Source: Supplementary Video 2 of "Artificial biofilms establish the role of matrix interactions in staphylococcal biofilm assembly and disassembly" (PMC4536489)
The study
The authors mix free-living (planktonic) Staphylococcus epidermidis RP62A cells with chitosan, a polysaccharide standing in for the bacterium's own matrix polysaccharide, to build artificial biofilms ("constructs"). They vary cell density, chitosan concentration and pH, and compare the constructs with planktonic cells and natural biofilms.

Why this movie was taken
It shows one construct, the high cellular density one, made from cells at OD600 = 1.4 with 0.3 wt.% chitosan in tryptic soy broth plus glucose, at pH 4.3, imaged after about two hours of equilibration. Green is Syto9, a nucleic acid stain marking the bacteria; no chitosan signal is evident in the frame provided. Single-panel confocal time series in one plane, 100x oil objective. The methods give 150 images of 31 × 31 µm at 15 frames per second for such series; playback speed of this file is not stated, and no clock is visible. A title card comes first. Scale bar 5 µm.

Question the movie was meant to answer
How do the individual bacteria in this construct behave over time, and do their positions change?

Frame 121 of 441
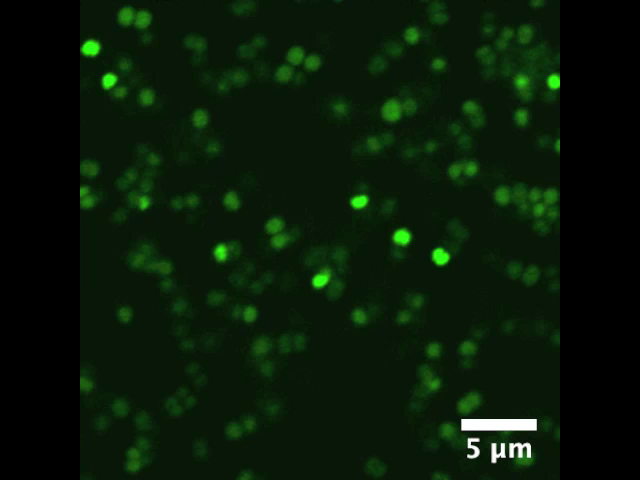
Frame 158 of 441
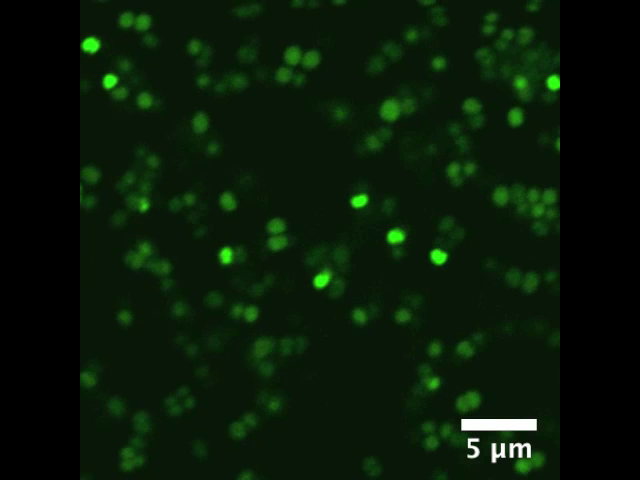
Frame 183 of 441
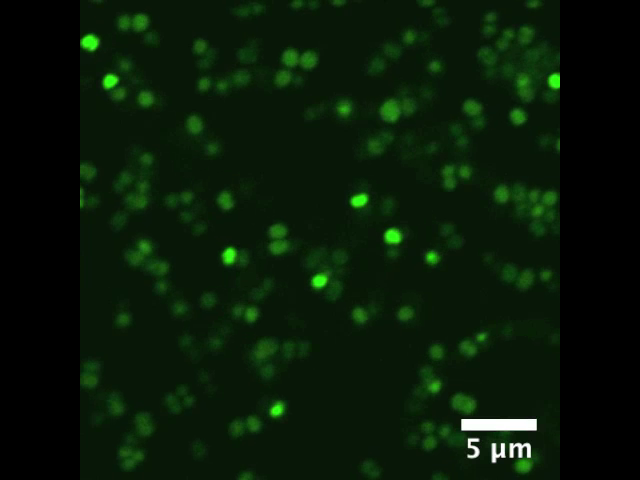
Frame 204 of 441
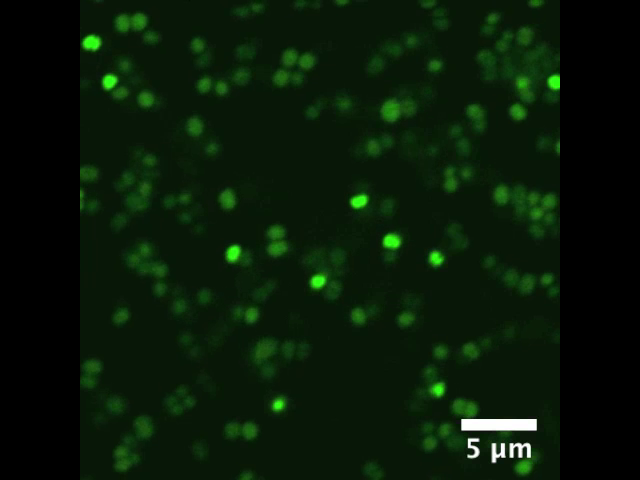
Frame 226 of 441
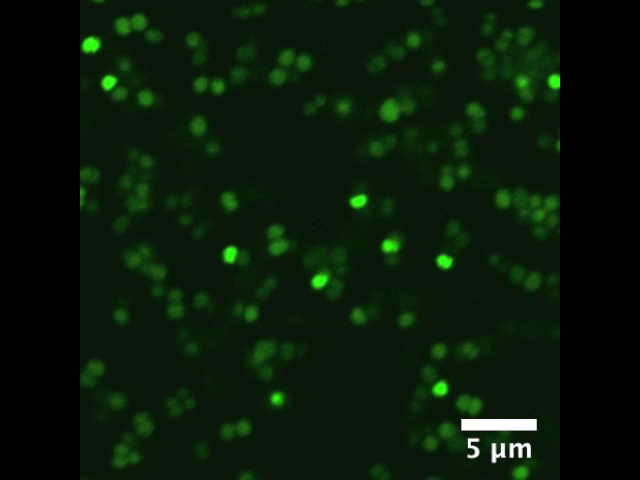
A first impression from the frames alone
Nearly fixed and mobile cocci of similar size coexist in one nominally uniform construct. Seen: between the first and last cell frames some singles, pairs and clumps keep almost the same place, while neighbouring pairs travel most of a cell diameter and turn without a shared direction. My earlier tracking gave a median net shift near 0.3 µm, about 8% of cells above 1 µm, and many tracks that level off. Established: uniform viscous drag gives similar-sized particles similar mean-squared displacements that keep growing with time. Inference: there are probably two or more restraint states, such as free in dissolved chitosan, tethered by chitosan or PNAG, or held on glass. A material called 'mobile' may then already contain a partly arrested subpopulation, an intermediate between the planktonic and arrested states.

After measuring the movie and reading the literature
Still and wandering bacteria share a mobile construct
In one bacterium-chitosan mixture labelled "mobile", 9 of 46 tracked groups of bacteria stayed nearly in place for ten seconds while the rest wandered, but a chitosan-free suspension shows the same mix, so it need not be a half-arrested state.

What holds the still cells cannot be tested here: the movie shows one plane for ten seconds, its height is not stated, and chitosan is not visible. What can be counted is that the bacteria do not all behave alike. Of 46 separate groups, 2 are immobile, 7 jiggle in place and 37 travel farther. The first reader's figures hold: median net shift 0.32 um, 5 of 76 tracks beyond 1 um.

This is more than one kind of Brownian motion gives. Twelve synthetic movies of comparable crowding, with varied group size and wall drag, put 0 of 641 groups below an MSD of 0.02 um2 at three seconds, against 7 of 46 in the real movie. Slow cells stay slow between halves. But mobilities form a continuum and two classes are not favoured, so the claim of 'two or more restraint states' is not shown.

The key control goes against a special chitosan state. The planktonic movie, without chitosan, has 14 of 33 groups pinned or confined, and a wider spread. Its tracking loses fast cells, which inflates that fraction, yet pinned cells are 6.3% of all its detections against 2.4% here. Two other movies also mix mobilities, one only on shorter tracks. The two arrested movies have no mobile groups.

The likeliest cause, by inference, is sticking near the coverslip with some clumping. Construct cells lie in a bottom layer (Fig. 2c). On glass, S. epidermidis is known to jiggle about a fixed point by 21 nm (this strain) or 78 nm (another). Neighbours beyond 3 um move independently, so no shared gel is seen. Against this, the 40-90 nm play of intermediate cells exceeds that of this strain on glass, the slowest tracks are in-plane singles, and neither crowding nor brightness predicts restraint. Flocs, the authors' account, help: 4 of 7 tracks in large groups are slow; but 11 of 16 slow tracks are in groups of one or two.

The authors mention flocs in Videos 1-5, drop the 1% most immobile trajectories and separate slow from fast cells for one sample per optical density. Their figures for this construct, including Fig. S1, show averages only. The observation is therefore real, partly reported, and a new case of known surface and floc restraint. What is left as new is a per-cell spread in one movie. Soft polymer tethering stays possible but unlikely until cells are tracked at known heights over passivated glass.

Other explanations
(1) Soft chitosan or PNAG tethers or local weak gel are the main cause, about 20%. For: 7 of 46 groups with 40-90 nm play, more than this strain on glass. Against: 11 of 33 intermediate groups in S1 without chitosan; no network in Fig. 3e,g at pH 4.3; no co-motion beyond 3 um. PNAG alone is not excluded by S1.
(2) Culture flocs (authors' account) are the main cause, about 14%. For: 4 of 7 tracks in large groups are slow. Against: of 16 slow tracks, 11 are in groups of one or two and 5 in larger ones; dropping the slowest 1% leaves SD 1.14 of 1.22. Partners out of plane are not excluded.
(3) One Brownian mode with noise, finite tracks, size and wall drag: under 1%; 12 rendered movies and 300 simulations fail to reproduce it.
(4) Drift, repeats or brightness loss: under 1%.
Survivorship inflates slow fractions (80% of S2 detections covered) but the rendered nulls include it.

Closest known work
PMC4536489 (source, opened): nearest; slow and fast cells acknowledged and ascribed to flocs. Left over: per-cell spread in this construct and slow cells that are singles or pairs.
PMC5491521 (opened, passages): cocci adhering to glass, including S. epidermidis, show confined Brownian motion with position SD defined as here; same behaviour and amplitude range; no chitosan or free population.
PMC9243289 and PMC9040867 (abstract or opening only, not opened): polymer-driven bacterial aggregation and polymer bridging; no tracking match seen.

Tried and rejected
Drift, repeats, brightness loss: rejected. Single Brownian mode: rejected. Separate mobility classes: not supported, BIC favours one. Crowding and brightness as predictors: none. Group size as a rank: not significant; only the contrast of five or more against fewer is (p=0.029, 7 tracks, chosen after seeing the data, tracks within a group not independent). Gel-like co-motion: none beyond 3 um. S5 long tracks: only 8, all slow, so S5 rests on shorter tracks. Tracking-free patch comparison: 22% of 119 S2 patches keep correlation >0.9, 34% fall below 0.3; S3/S4 all stay. Searches found no paper on mixed mobility in such constructs. Could not be run: height-resolved tracking, passivated glass, labelled chitosan, PNAG-deficient strain, inert beads.

